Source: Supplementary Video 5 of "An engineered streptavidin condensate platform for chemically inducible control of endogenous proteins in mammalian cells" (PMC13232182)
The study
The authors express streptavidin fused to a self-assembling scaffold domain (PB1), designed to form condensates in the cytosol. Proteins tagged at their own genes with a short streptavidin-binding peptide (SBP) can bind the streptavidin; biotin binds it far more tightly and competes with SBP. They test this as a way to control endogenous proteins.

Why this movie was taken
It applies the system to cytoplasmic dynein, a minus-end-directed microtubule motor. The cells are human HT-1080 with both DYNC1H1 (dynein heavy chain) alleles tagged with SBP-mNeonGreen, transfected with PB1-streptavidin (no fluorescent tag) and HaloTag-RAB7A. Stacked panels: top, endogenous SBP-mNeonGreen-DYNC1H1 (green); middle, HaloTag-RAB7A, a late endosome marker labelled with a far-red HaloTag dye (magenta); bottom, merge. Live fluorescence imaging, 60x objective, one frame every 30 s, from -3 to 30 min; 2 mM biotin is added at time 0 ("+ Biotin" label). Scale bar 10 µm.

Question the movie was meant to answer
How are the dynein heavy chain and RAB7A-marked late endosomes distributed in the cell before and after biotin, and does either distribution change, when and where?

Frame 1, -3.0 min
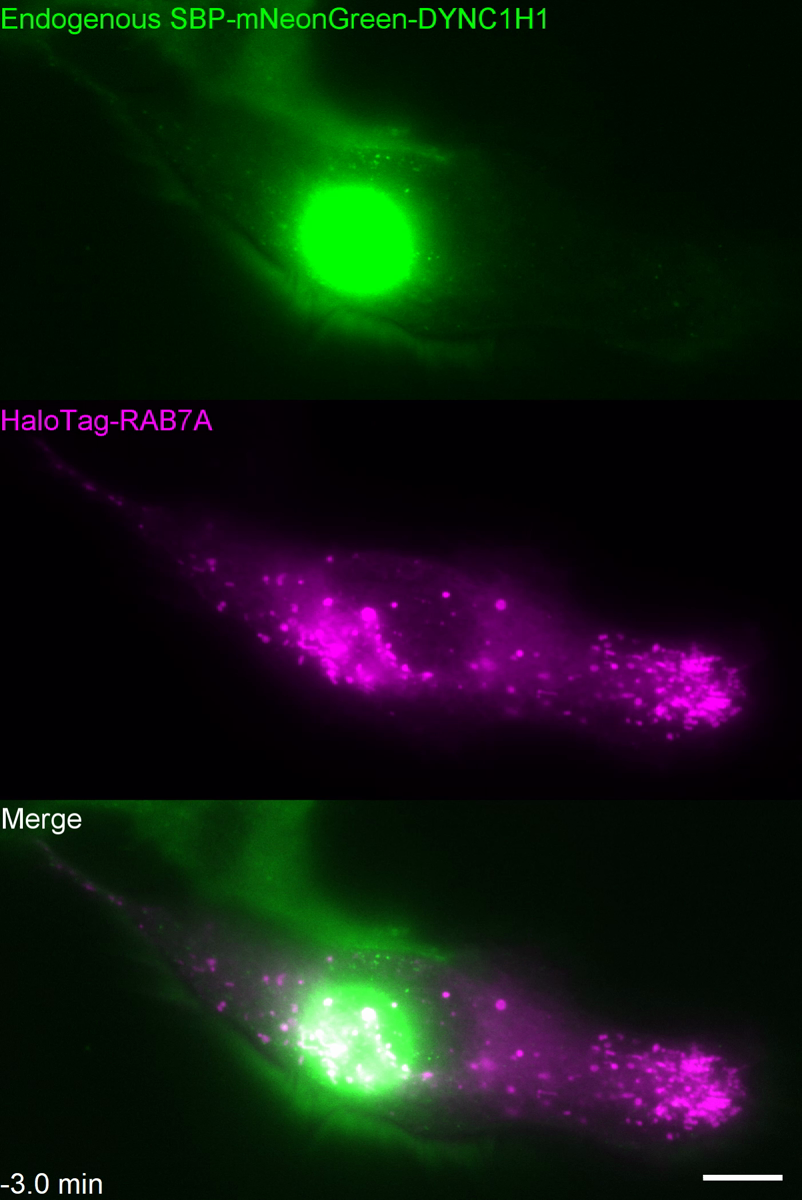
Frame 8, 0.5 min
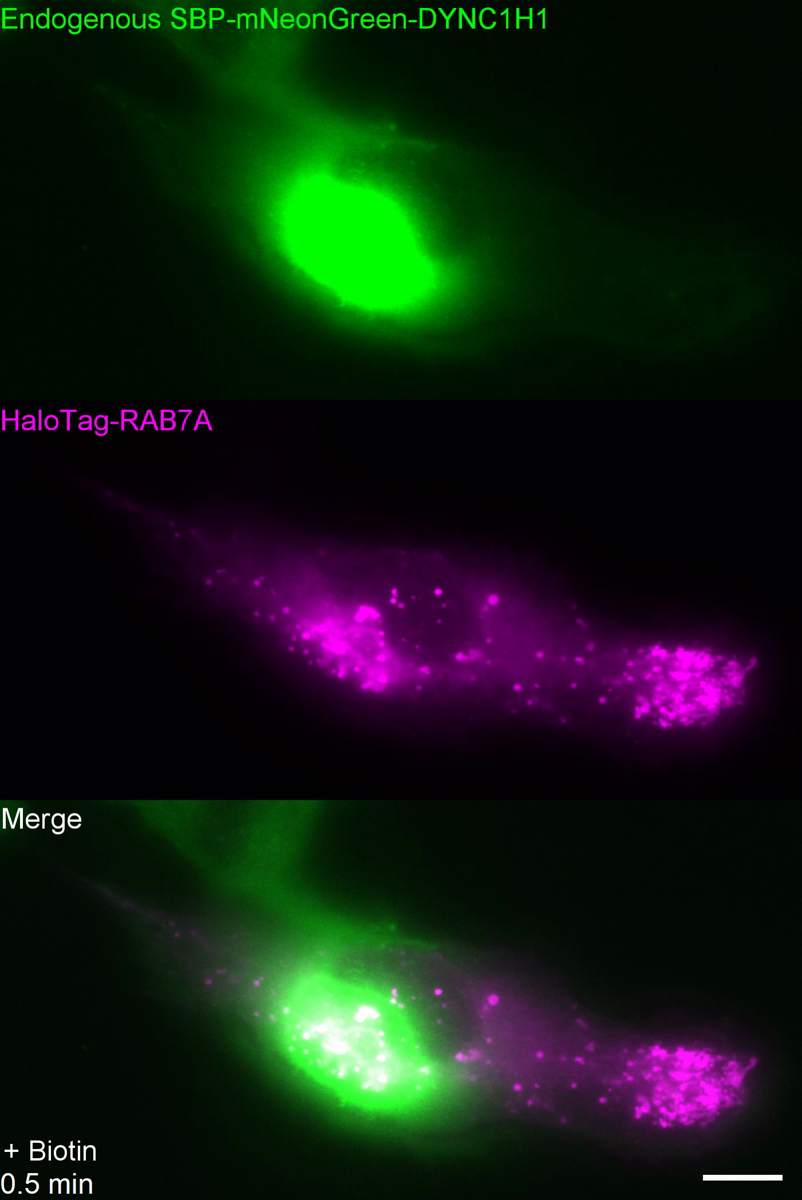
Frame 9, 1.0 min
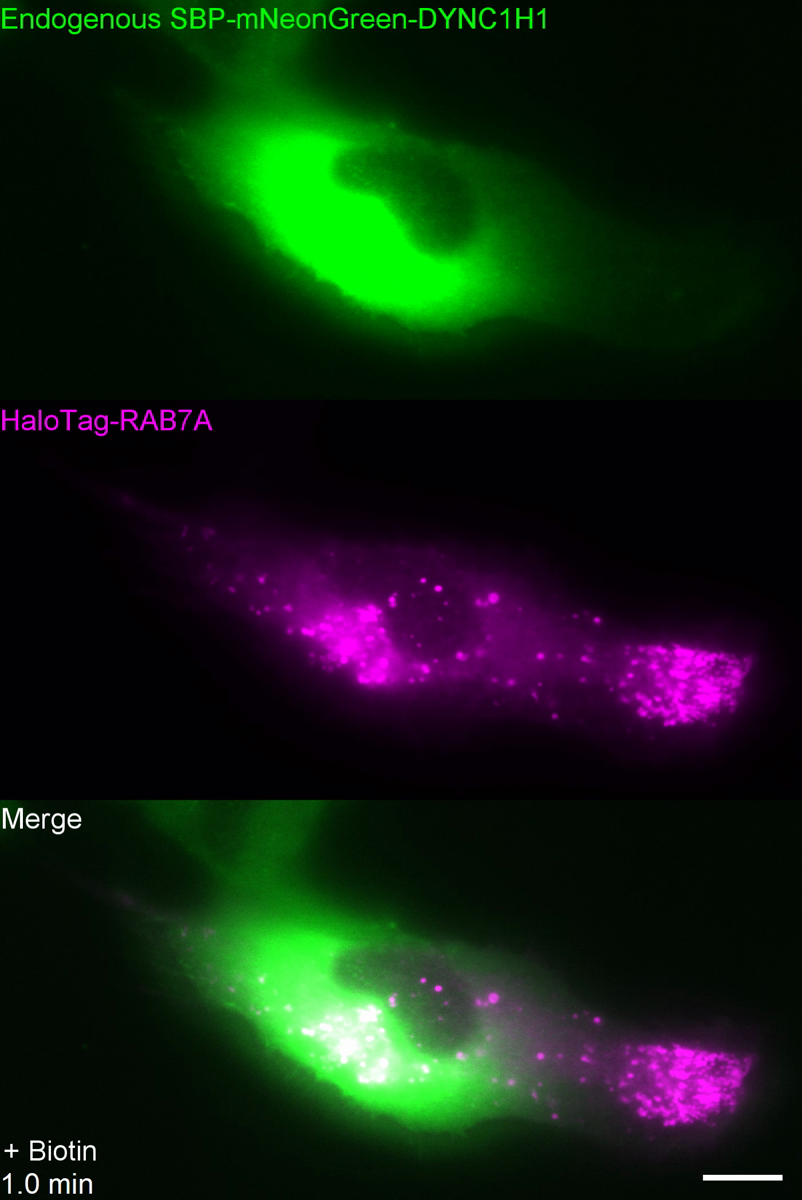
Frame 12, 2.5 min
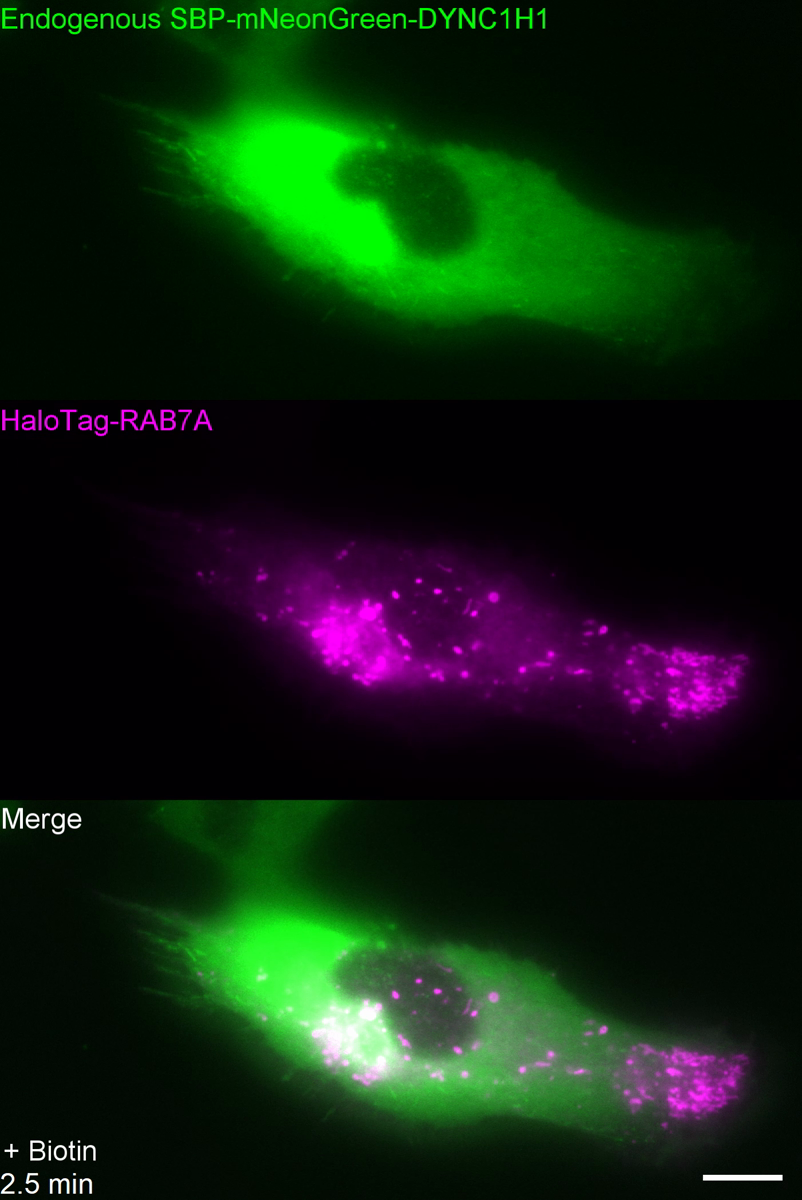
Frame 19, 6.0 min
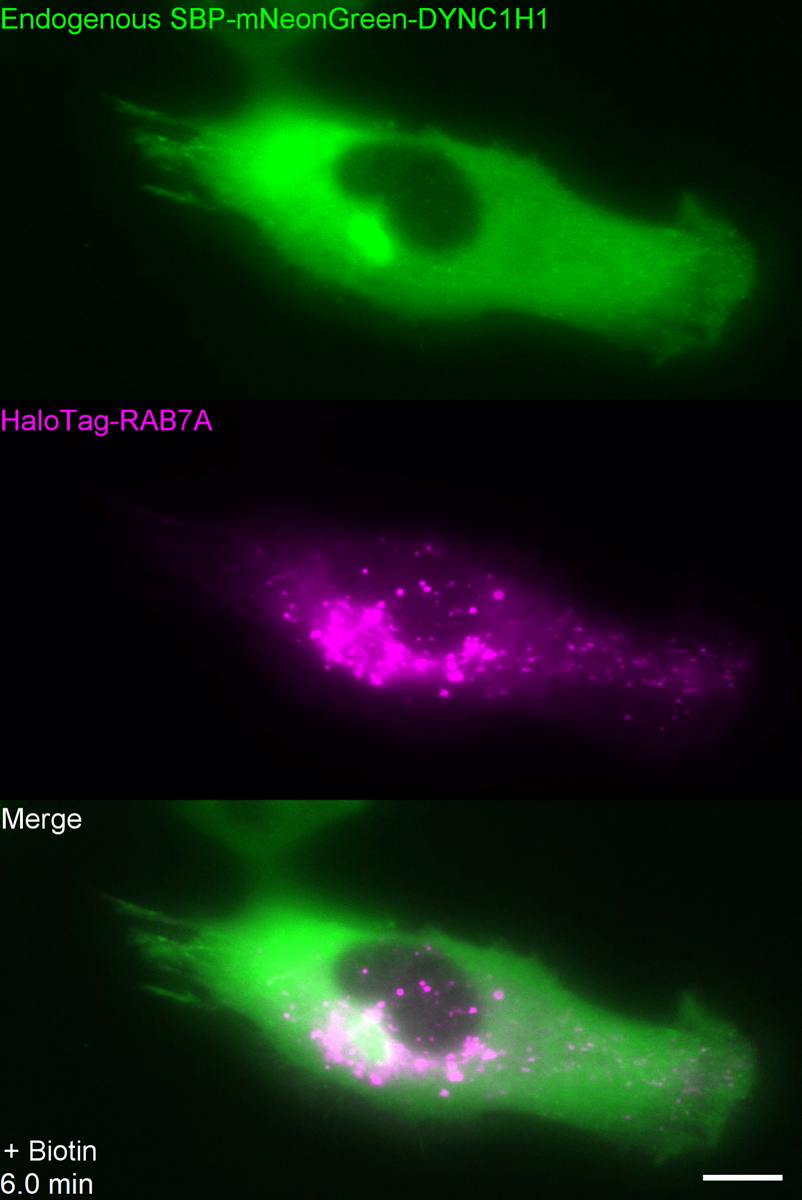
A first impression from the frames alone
Distal endosomes leave while local dynein is only partly restored. The cluster starts to thin at 1.5 to 2 min, as local dynein begins to rise, and is half cleared near 3 min, when dynein has made only a fraction of its later rise. A linear dependence on bulk motor would predict slower clearance. Endosomes may sit near a tipping point between kinesin and dynein, with adaptors already loaded and waiting. Switch-like behaviour would be a useful quantitative property of late endosome transport.

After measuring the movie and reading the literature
Early endosome departure needs no dynein switch
In one cell, half of the late endosome signal leaves the far end before the freed motor protein dynein is fully back there, and a simple rule in which more motor means faster departure is enough to explain it without a hidden switch.

With dynein locked in a condensate, late endosomes pile up at the far end of this cell. After biotin, dynein spreads outward and the pile empties. The first reader saw the pile half gone near 3 min, with dynein there far from restored, and proposed a switch.

What cannot be tested here comes first: there is one cell of this design, no held intermediate dynein level, and no adaptor label. Also, a model using only time since release fits as well as one using dynein (rms 0.0128 against 0.0137; a sigmoid in time 0.0090). A causal dose law is therefore not shown.

The timing is real in signal. RAB7A is half cleared at 2.97 min, at 32% of the dynein rise, whose own half-time is 4.24 min; puncta-weighted signal gives 3.32 min and 37%. Drift, saturation and repeated frames do not explain it, and the signal moves inward. Counted spots, however, halve only at about 4-5 min. Crowding delays that count, yet the lead is partly a matter of readout.

The inference fails. Endosomes remaining is an accumulated quantity; motor level sets a rate. A rate strictly proportional to local dynein reproduces the curve (rms 0.014), with half clearance near 3 min, so the lead needs no switch. Quadratic and cubic laws fit three to four times worse; the free exponent is 0.88, or 0.73-1.33 elsewhere. Most simulated steep switches were recognised, though one with a low threshold returned exponent 0.97 with a poorer fit.

Several results resist strict local proportionality. Columns along the pile clear together although local dynein differs several-fold; slopes across space exceed 1; a forward drift model cannot separate exponents 0 to 2; puncta-weighted loss begins abruptly; a mildly saturating law fits better; and a 5% offset moves the exponent between 0.55 and 1.18. I therefore keep only this: in 1 of 1 cell, graded clearance is sufficient, and a tipping point is neither needed nor fully excluded.

In the one other movie where order can be tested, RAB5A endosomes are half cleared from their peak near 11 min, with dynein at 0.70: the early lead does not repeat, though the cargo differs. The rapamycin movie repeats the clearance but not the order.

The paper shows this cell in Figure 3f and ties clearance to captured dynein in 3g, and repeats it in Figure 5e,h. It does not plot rate against dynein. Dynein dependence of late endosomes and graded bias by motor number are known. The effect is reported and ordinary; the switch is not supported.

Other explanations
1. Steep tipping point (first reader's): about 12%. For: near-synchronous clearing of columns despite different local dynein, abrupt tophat onset, slopes over 1 across space. Against: n=2-3 fit the whole cluster three to four times worse; most simulated switches were detected; a step in time fits worse (rms 0.022). Not excluded at a low threshold. 
2. Saturating dependence (adaptor or dynactin limiting, half-maximal near 0.26): about 30%, overlaps with the graded explanation. Hill h=1.5, rms 0.0093. A slow residual pool, refilling or baseline error would look the same. 
3. Rate follows time since release, not local dynein (whole-cell release, dynactin loading, motor arriving unseen): about 20%. Time ramp or sigmoid fits equal or better, and columns clear together. Against it being unrelated to captured dynein: Figure 3g, n.s. without biotin, with empty vector and in wild-type cells with biotin. 
4. Readout inflates the lead: likely contributes, about 50%. Spot counts halve at 4-5 min; late tip spreading lowers the apparent dynein fraction (0.26 becomes 0.37, 0.16 becomes 0.24 when normalised at 8 min). 
5. Bleaching, drift, focus: under 3%.

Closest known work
PMC13232182 (opened) is nearest: same cell, same clearance; does not relate rate to dynein. 
PMC10662051 (opened): reconstituted vesicles with dynein-dynactin-BICD2 and kinesin-3; more of one motor biases runs its way, reversals come from stochastic engagement of few motors. Same graded idea; in vitro, no release in cells. 
PMC7737607 (opened): ciliobrevin D disperses late endosomes, whose retrograde transport relies on dynein; no release kinetics or dose. 
PMC11130734, PMC4674899, PMC13507173, PMC10035078: abstract openings only; motor numbers and dynein teams on endocytic cargo. 
Left as new: only a one-cell rate-against-dynein plot, which cannot separate dose from time.

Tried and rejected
Steep exponents (n=2,3) and a step in time: worse fits. Forward drift model along the cell: does not separate exponents 0-2, so withdrawn as support. RAB5A exponents: tail widens and signal rises before clearing, fits poor (rms 0.25-0.54), not used. Spot counting: done, goes against an early lead, crowding-limited. Column half-times and cross-column slopes: against strict local proportionality, but confounded by refilling, edge movement and taper.

